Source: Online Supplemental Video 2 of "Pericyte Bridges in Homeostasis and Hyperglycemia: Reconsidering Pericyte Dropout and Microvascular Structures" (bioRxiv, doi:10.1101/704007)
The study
The authors examine how pericytes, the cells that wrap capillaries, are arranged relative to microvessels in mice, mainly in fixed retinas under conditions relevant to diabetic retinopathy. They add live imaging of vessels at the border of the cornea and sclera (limbal vessels), a bed well suited to imaging in living animals.

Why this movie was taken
Fixed tissue cannot show cell behaviour over time. The movie is an in vivo time-lapse of the limbal vessel network in an adult Myh11-CreERT2 ROSA floxed-STOP tdTomato mouse, 2 days after a silver nitrate burn to the cornea, used to provoke an angiogenic response. Red is tdTomato in Myh11-lineage cells (pericytes; the lineage also includes smooth muscle cells). Green is perfused isolectin IB4, labelling vessels. Single panel, scanning confocal, 10X/0.3 objective, frames about 2.5 min apart; many frames in the file are repeats. No clock or scale bar is printed. The supplement describes Videos 1 and 2 together and does not say how they differ.

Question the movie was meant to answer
How do the red-labelled cells and their processes behave over time relative to the green-labelled vessels, if they change at all?

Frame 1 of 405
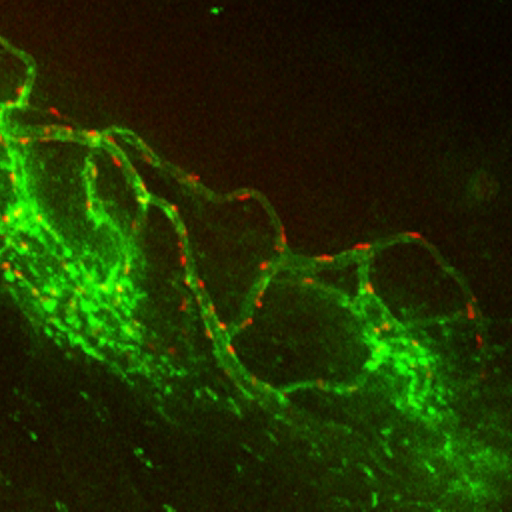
This is the limbal microcirculation, the vascular arcade that feeds the edge of the normally avascular cornea. Endothelial cells form the tubes, and pericytes sit on their outer surface, where they normally help stabilise the wall and restrain sprouting. A corneal silver nitrate burn releases inflammatory and angiogenic signals, and in other models pericytes can loosen or migrate as vessels sprout. The movie tests whether these cells or their processes do so here, two days after injury.

The arcade is intact at the start: isolectin IB4 outlines continuous, branching loops, often with two bright walls flanking a dimmer lumen. Myh11-lineage cells are spaced along these walls as short, mostly longitudinal bodies. Without obvious circumferential bands, most are probably pericytes rather than smooth muscle. A few lie away from any clear vessel, either detached, bridging, or on a vessel too faintly labelled to see. One of these, alone above the main trunk, sends a faint tapering process toward the trunk; most other fine processes are lost at this magnification.

Two dense, ragged IB4-rich zones adjoin the arcade and contain lineage cells too. The loops bulge the other way, toward a vessel-free area that is presumably the cornea, so these zones probably belong to the scleral side. I would guess denser limbal plexus packed with IB4-binding macrophages, rather than sprouts heading for the burn. The small, separate IB4-positive bodies beyond them are probably leukocytes or macrophages. One frame cannot establish growth or migration.

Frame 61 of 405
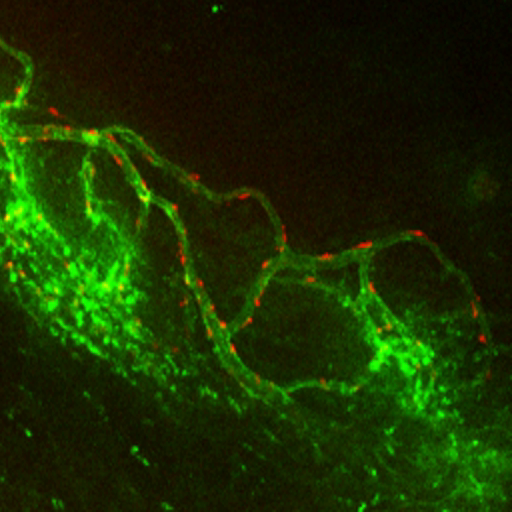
Pericytes hold their posts over these roughly 10 minutes: nearly every Myh11-lineage cell on the arcade can be matched one-to-one with its starting position, including those at branch points and the lone cell above the trunk. Toward the outer loop, cells and vessel shift slightly together, which is tissue movement rather than migration. Stable adhesion to the shared basement membrane probably keeps the cells in place despite the burn. Calibre and branching are also unchanged, so there is no visible vasomotion or regression.

A small exception lies beside the long descending vessel, where one of two touching off-vessel lineage bodies swings sideways by about half a body length while its partner stays. That could be a cell or process changing shape, but it is near the limit of what can be resolved.

Around the smaller IB4-rich zone, the thin IB4-positive strand reaching the outer loop becomes faint and broken, and more puncta appear beside it. Remodelling or moving IB4-binding cells could do this, but the neighbouring loop also sharpens, so a small focal shift is at least as likely.

Many isolated IB4-positive bodies beyond the larger zone barely move. Crawling leukocytes would usually cover several body lengths in 10 minutes, so resident macrophages fit better.

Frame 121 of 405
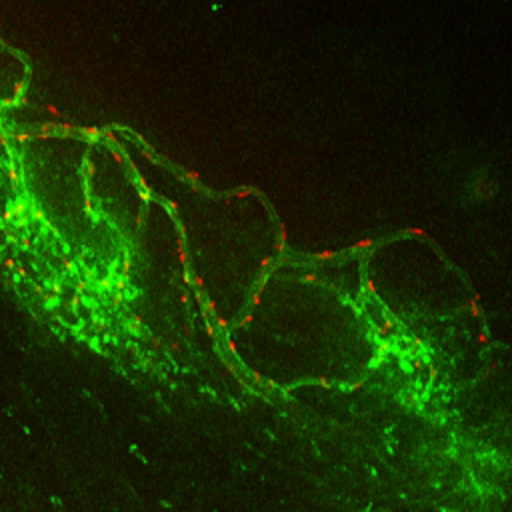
Most pericytes again keep their places, but at the far bend of the outer loop a lineage cell starts to change shape. The lowest lineage cell there, compact until now, draws out along the outer wall, its tip advancing by nearly one body length while the neighbouring pair stays fixed. The next cell up also broadens toward the inside of the loop. This looks like process extension along the vessel wall, although a tilted cell coming into focus could contribute. Elsewhere on the arcade cells and vessels shift together by a small, similar amount, and calibre and loop layout are unchanged.

Two connections become easier to see. A thin IB4-positive link now joins the short inner loop beside the larger IB4-rich zone to the main trunk, and the broken strand at the outer loop near the smaller zone is partly traceable again. That reappearance argues against regression; slightly different depth sampling is the likeliest cause, so I would not call either link a sprout.

The off-vessel lineage cells beside the long descending vessel appear sharper, with a faint IB4-positive line alongside, so at least these may sit on a thin or poorly labelled capillary rather than being detached. The two touching bodies among them have drawn together into one compact spot.

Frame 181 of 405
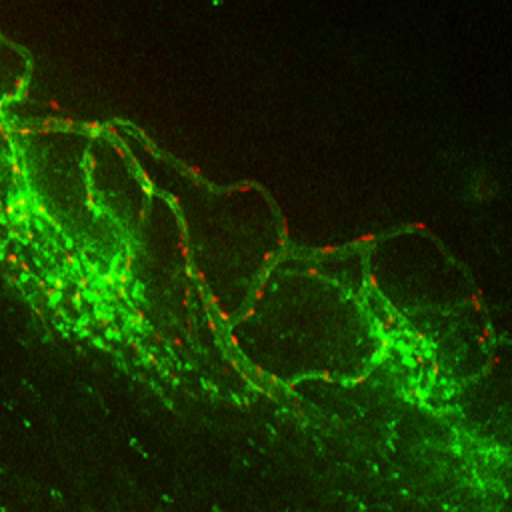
At the far bend of the outer loop, lineage bodies now move while most pericytes stay anchored. A small, bright Myh11-lineage body separates from the inner side of the middle lineage cell, lies beside it, then swings round to sit just below it. The middle cell and the pair above hold their positions, so tissue drift does not explain this. The body could be a motile cell, a process tip in focus or a cell fragment. The lower cell remains drawn out along the outer wall, with a bright tip and a faint tail leading back to its old position, as expected of an extended process.

Beside the long descending vessel, the compact off-vessel spot also resolves into two bodies again, the lower one now nearly a body length from its partner. The thin capillary there is clearer, so these are probably mural cells that are rearranging rather than fixed.

Elsewhere the lineage cells I can follow keep order and spacing while vessels and cells drift together by less than a cell length, and branching and calibre hold. The outer loop can now be traced around its far end, and the lower trunk and the edge of the larger IB4-rich zone show more vessels and lineage cells. Such widespread gains fit a slight focal shift better than growth.

The lone lineage cell above the main trunk keeps its place and its faint process toward the trunk, without a clear vessel beneath, so it remains a candidate bridging cell.

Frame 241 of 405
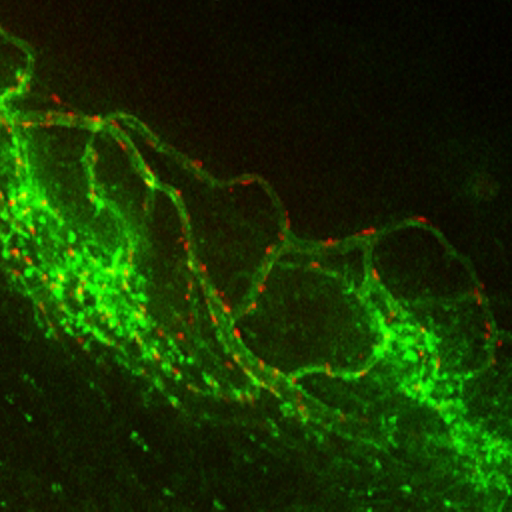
Lineage bodies at the far bend are now travelling in opposite directions along the vessel wall. The bright tip on the outer wall moves about one body length further up the loop, most of it within some 5 minutes, and its faint tail disappears, leaving it separate from the lower cell, which then sharpens in its old place. The small inner body meanwhile settles just below the middle cell. The middle cell and the pair above keep their spacing. A single tilt or focal shift should not send neighbours opposite ways, so cell or process movement is the better reading, though an out-of-focus link between tip and parent cell cannot be excluded.

On the lower part of the long descending vessel, another small lineage body draws away from its parent cell along the outer wall, by roughly half to one body length. Along the trunk and most of the arcade, however, pericytes keep order and spacing as everything shifts together, which is what stable attachment would look like.

Branching holds. The far outer loop's IB4 outline becomes somewhat slimmer, but the focal plane is changing, so I would not call it constriction. The lower trunk can be followed deeper, and more lineage cells appear at the lower edge of the larger IB4-rich zone; these gains still fit a focal shift better than new growth or pericyte recruitment.

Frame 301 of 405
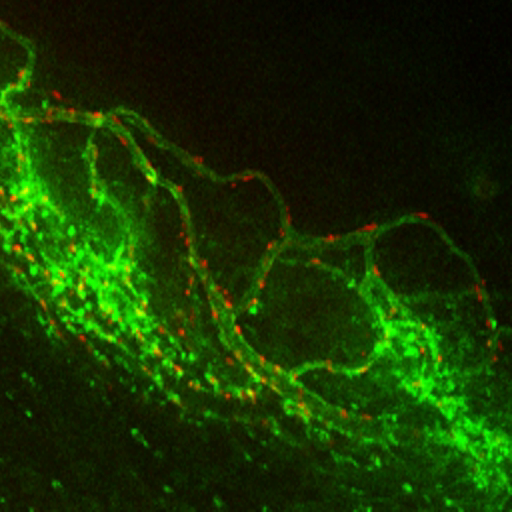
An IB4-positive cell crawls along the far outer loop while a neighbouring lineage body also moves. The IB4-positive cell is first distinct on the loop's lower limb, near the smaller IB4-rich zone, stretches as it rounds the bend, passes the lower lineage bodies and reaches the middle lineage cell. It covers about five lineage-cell lengths in 7 to 8 minutes, far too slow for a cell carried in flowing blood, so it is probably a crawling leukocyte, such as a monocyte, macrophage or neutrophil. It could be inside the lumen or on the outer wall.

As it arrives, the small inner lineage body slips about one body length down the wall, away from the middle cell. Contact or traction from the leukocyte could cause that, but one coincidence does not show it. The outer-wall lineage body stops advancing and starts back toward the lower cell.

Other IB4-positive bodies arrive too. One appears near the lone lineage cell above the trunk, having not been there before, and creeps toward the trunk. Another appears at the junction of trunk and short branch and settles against the lineage cell there. Neighbouring pericytes and walls were already in focus, so recruited or locally moving immune cells fit better than a focal shift.

Most pericytes elsewhere hold their places. Lineage cells along the lower trunk and larger zone sharpen in rows, as expected for mural cells on capillaries coming into focus. No sprouting is visible.

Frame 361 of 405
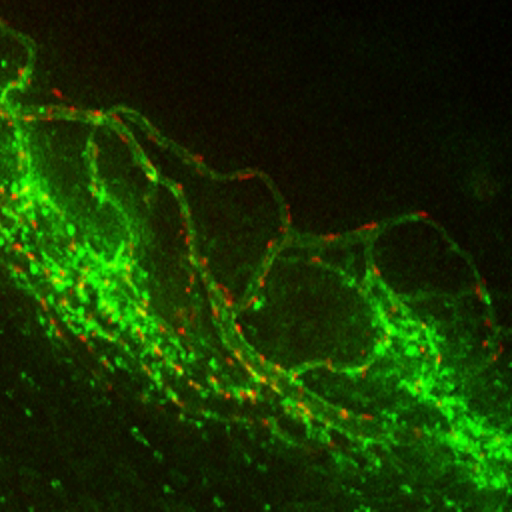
The crawling IB4-positive cell continues along the far outer loop and then stops. It covers two to three lineage-cell lengths in about 5 minutes, reaches the upper pair of lineage cells, and stays beside them for the rest of this interval, sometimes slightly elongated. The pair and the middle lineage cell barely shift. Arrest after crawling is typical of leukocytes in inflamed vessels; in other tissues neutrophils also move along pericyte processes beneath the endothelium (PMC9672103), but here the layer it occupies cannot be seen.

The lineage bodies below behave differently. The outer-wall body, which had advanced up the loop, moves back down toward the lower lineage cell and lengthens in that direction, as a retracting process or returning cell would. The small inner body keeps its new distance from the middle cell but shifts about half a body length toward the inside of the loop. These are local movements, not tissue drift.

Another compact IB4-positive body appears beside the loop near the upper trunk. The one that had been by the lone lineage cell reaches the trunk and overlaps its margin, while the one on the short branch stays close to its lineage cell. This strengthens the case for mobile immune cells.

Other pericytes on the arcade keep their order, and branching holds.

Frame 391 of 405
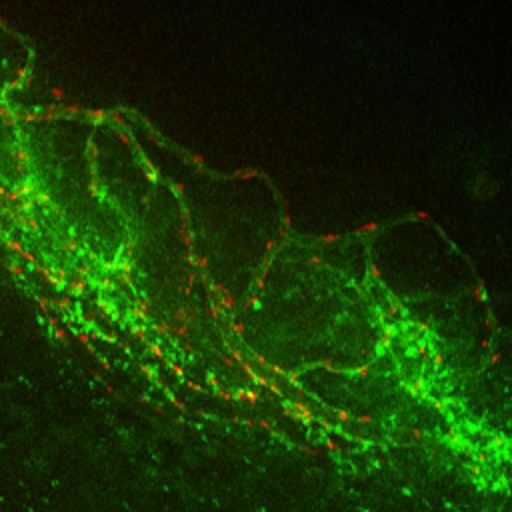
At the far bend the outer-wall lineage body closes the last gap to the lower lineage cell: the two first form one long streak, then a single elongated cell lying where the lower cell was at the start. An excursion out along the wall and back to the same place suggests a process that extended and retracted, or a small cell that returned; the junction is too fine to tell. The inner lineage body stays where it had moved.

Other pericytes remain in place: Myh11-lineage cells along the arcade, including the lone cell above the main trunk, keep their order and spacing, and the loops keep their layout. The IB4-positive cell that crawled along the far bend stays beside its pair of lineage cells, becoming more compact again, and the body on the short branch stays put. Crawling leukocytes often pause like this, though adhesion to the wall is only inferred here.

A late, abrupt and field-wide change is most likely a focal shift. Isolated IB4-positive bodies beyond the larger zone fade together, the descending trunk's walls blur, and rows of lineage cells at that zone's lower edge sharpen along thin vessels. I would not read these as cell departure, vessel narrowing or pericyte recruitment. Faint IB4-positive patches also emerge between the loops, a reminder that appearance alone is weak evidence of recruitment; the crawling cell remains the stronger case.

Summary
The limbal arcade supplies the edge of the avascular cornea. Its endothelial tubes carry pericytes, which normally help stabilise the wall. The file holds 27 distinct images, so at about 2.5 minutes each it spans roughly 65 minutes.

Most Myh11-lineage cells keep their order along the arcade while cells and vessels drift together by about two cell lengths in all, probably because they are firmly attached. A minority move. At the far bend of the outer loop, one lineage body advances along the outer wall from its parent cell (frames 106–211, about two body lengths), then returns and merges with it by frame 376. Another separates from the middle cell and slips about two body lengths along the inner wall (frames 136–301). Smaller rearrangements occur beside the descending vessel.

From about frame 256 an IB4-positive cell, probably a leukocyte, crawls along the outer loop, covering about eight lineage-cell lengths in 12 to 13 minutes, and stops beside a pair of lineage cells by frame 331. Other IB4-positive bodies arrive near the trunk and short branch. Loop layout holds, with no clear sprouting or regression. Increasing visibility of lower vessels, and the abrupt change at frame 391, fit focal shifts. The far outer loop's IB4 outline becomes slimmer, but focus prevents a verdict on calibre.

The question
Largely answered for bodies, partly for processes. Most lineage cell bodies stay fixed relative to vessels for an hour, but a few small lineage bodies or process tips move along the wall over minutes, some reversibly. Neighbouring cells stay put, and at the far bend two bodies move in opposite directions, so drift or one focal shift is a poor explanation. The companion video shows a lineage body drawing away from a loop's outer wall, so such behaviour recurs.

Whether each moving body is a process tip, a whole cell or a fragment is unresolved, and thinner processes would be missed. In adult brain, pericyte processes extend over days while cell bodies stay fixed (PMC6057109), so these changes look fast by comparison. Both videos follow a burn, so neither shows whether injury causes the movement.

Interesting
1. A lineage body leaves a cell at the far bend, trailing a faint tail, and later rejoins it (frames 106–376). This could be a pericyte process that extends and retracts. Movement is fairly certain, the process reading moderate. Membrane-targeted reporters with a nuclear label and fast, drift-corrected stacks, in burned and uninjured eyes, would decide.

2. The inner lineage body slips along the wall just as the IB4-positive cell reaches it (frames 256–271). Leukocyte contact may displace or stimulate pericyte processes, but that body had begun moving earlier and this is one case. Confidence is low. Leukocyte reporters, a luminal dye and many scored encounters would test it.

3. The lone lineage cell above the trunk keeps its place and a faint process toward the trunk throughout, with a very faint IB4-positive strand in places. It could be a stable pericyte bridge or a cell on a thin capillary. Confidence is low to moderate. High-magnification stacks with collagen IV, endothelial and perfusion labels would distinguish them.

